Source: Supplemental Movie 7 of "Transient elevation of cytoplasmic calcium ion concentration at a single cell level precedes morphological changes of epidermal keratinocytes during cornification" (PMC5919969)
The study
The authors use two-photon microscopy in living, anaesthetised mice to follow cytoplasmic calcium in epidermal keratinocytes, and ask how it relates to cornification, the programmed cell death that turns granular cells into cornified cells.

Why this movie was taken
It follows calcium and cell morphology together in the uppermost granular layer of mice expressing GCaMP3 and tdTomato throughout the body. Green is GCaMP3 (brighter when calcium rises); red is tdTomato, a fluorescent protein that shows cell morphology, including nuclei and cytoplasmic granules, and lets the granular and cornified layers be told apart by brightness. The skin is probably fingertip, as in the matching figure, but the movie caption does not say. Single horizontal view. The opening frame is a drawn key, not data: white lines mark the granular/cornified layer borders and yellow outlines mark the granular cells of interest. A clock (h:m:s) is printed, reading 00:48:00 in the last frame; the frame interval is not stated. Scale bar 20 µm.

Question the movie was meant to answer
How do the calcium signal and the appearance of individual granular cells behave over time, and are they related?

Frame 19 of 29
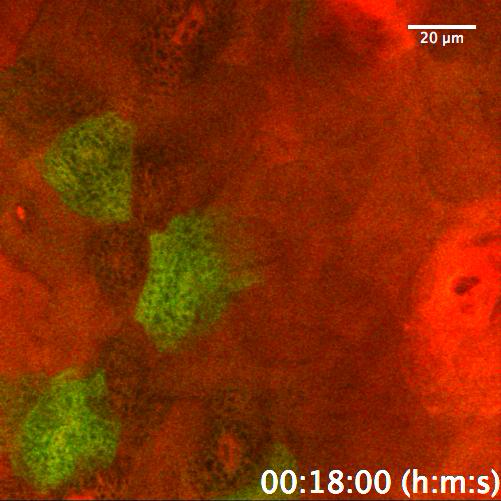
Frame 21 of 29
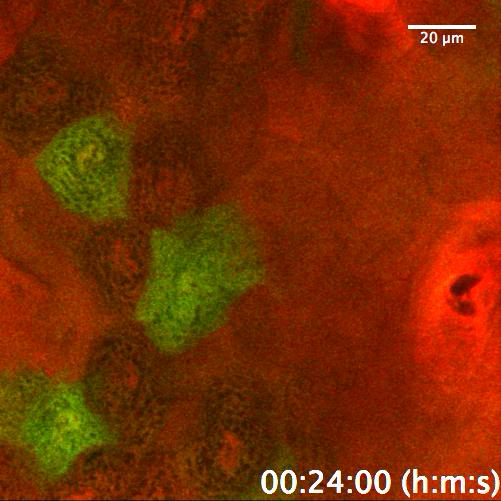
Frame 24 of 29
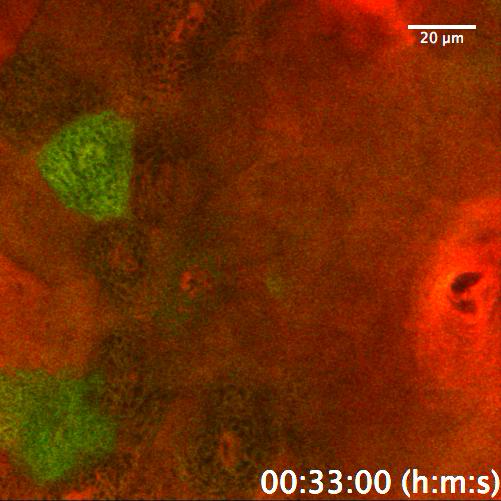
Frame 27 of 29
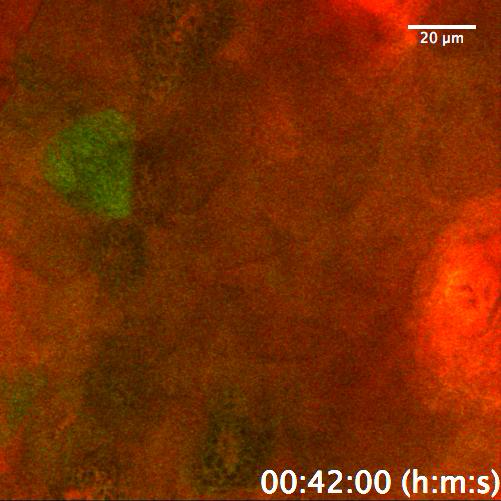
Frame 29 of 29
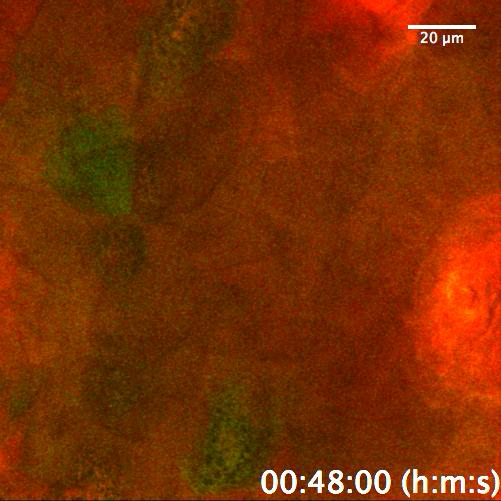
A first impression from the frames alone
TdTomato dips and then jumps across the cell within about one frame. Seen: the central cell's tdTomato dips at 30 min and reaches near cornified brightness by 33 min. The lower cell makes its jump between 36 and 39 min. New synthesis is unlikely to fill a cell this quickly, and a leaking cell should get dimmer. Inference: rapid loss of water or volume, flattening, or a change in optical properties or pH may concentrate or unmask the fluorophore. The central jump is the stronger case, because the void pattern in the cornified mound is stable then. The lower cell's jump coincides with the voids shrinking, so focus may contribute.

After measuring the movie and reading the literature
Red marker dims then brightens during skin-cell cornification
In three of three marked cells of one movie, the red marker dims slightly as the calcium signal falls and then brightens to about the level of the dead layer over roughly 3 to 12 minutes, a sequence the source paper already plots and links, tentatively, to cell shrinkage.

Granular skin cells turn into dead cornified cells within minutes. In this movie the red marker brightens in three of three marked cells as that happens. Why it brightens is not shown: thickness and total red signal cannot be measured in one plane, and no other movie carries tdTomato.

The brightening is real. There are 17 distinct frames 3 min apart, with less than 1 px shift. Relative to cornified tissue, the central cell rises from 0.590 to 0.767 and 0.861 between 30 and 36 min; the lower goes from 0.656 to 0.893 between 36 and 39 min. The main steps, x1.30 and x1.36, exceed every background tile. The left marked cell rises more slowly, from 0.738 at 3 min to 0.996 at 15 min. So 'one frame' fits one of three cells. An unmarked upper cell whose calcium signal is still falling does not brighten.

The dip is weaker. Uncorrected, it is 6-17% across cells and controls. Allowing green light to leak into red at 0.18 leaves 7-13% in the lower cell, 4-6% in the left and 2-6% in the central; the leak is poorly known, and the lower cell's own calcium rise shows little of it. The left dip only matches the most extreme background tile.

Flattening with loss of volume is the best explanation. The cells change on separate schedules and a nuclear remnant stays visible while the cytoplasm brightens. Against concentration as the sole cause, mound voids shrink during the lower jump and the second central step, and the end state looks like the cornified layer, which may simply fill the slice above a thinned cell. Both may act. pH and new synthesis are unlikely and untested.

The source paper has the observation: Fig. 5c plots tdTomato falling then rising, the text times the rise to the end of the calcium fall, and condensation through volume loss is suggested for the layer contrast. Figures 3, 4, 6, 7 and Supplemental Fig. 3 add no such trace. The nearest outside result, PMC7099034, saw cultured human cells thicken while a dye dimmed, then flatten while it brightened. That makes swelling a fair guess for the dip, but in-plane area did not grow and thickness is untested. What is left as new is that reading alone, so the interest is low.

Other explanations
(1) Overlying cornified layer enters the slice as the cell thins, without much true concentration: about 25% as the larger part, probably contributing. For: final level and texture match cornified tissue; voids shrink 33-39 min. Against: nuclear remnant in plane, intermediate states (central 33 min, left 6-12 min). Not separable in one plane.
(2) Whole-field focus drift alone: under 5%. For: void shrinkage 33-39 min. Against: 3 cells brighten at different times, neighbours do not.
(3) GCaMP bleed-through makes the dip: could explain much or all of the central dip; leaves -7 to -13% in the lower and -4 to -6% in the left at 0.18. Wrong sign for the jump. The lower cell's own GCaMP rise shows little or no bleed (-0.25 to 0.03), which is against it, so the size stays open.
(4) pH or unmasking: under 5% as main cause, untested. Acidification in dying SG1 cells is reviewed in PMC10744242; acid should not brighten tdTomato (established knowledge).
(5) Synthesis or leakage: unlikely from speed and sign (inference).

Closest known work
PMC5919969 (source, opened): same fall and rise, plotted and partly explained.
PMC7099034 (2020, opened): nearest outside paper. Human epidermal equivalent, 3D at 3 min intervals; cells thicken while cytoplasmic dye dims, then flatten while it brightens. Differs: culture, dye, no calcium, about 9 min expanding and 9 min flattening.
PMC9102150 (opened in part): bulk water rises early in corneoptosis in vitro, over hours, no discernible volume change; weak parallel.
PMC10744242 (opened in part): acidification and granule loss; says calcium remains high.
PMC11096370: listed only, not opened.
Left as new: at most the reading of the already plotted dip as swelling in living mouse skin.

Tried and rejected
Repeated frames: none in the data. Drift: under 1 px. Tile variation: all central and lower jump steps exceed it; left dip only equals its extreme. In-plane area as a swelling test: no growth (10,663 px at 24 min, 10,302 at 27, 9,466 at 30), against lateral swelling, but the threshold follows a fading signal and says nothing of thickness. Other green cells: the bottom-right region contains the printed clock and was discarded; a lower-left edge region dips (0.90 at 30 min) and recovers (1.09 at 36) but was not counted, being small and at the frame edge. My first bleed correction suggested that 0.2 abolished the central dip; with five controls that depends on the control. Saturation: at most 2.6% of red pixels.

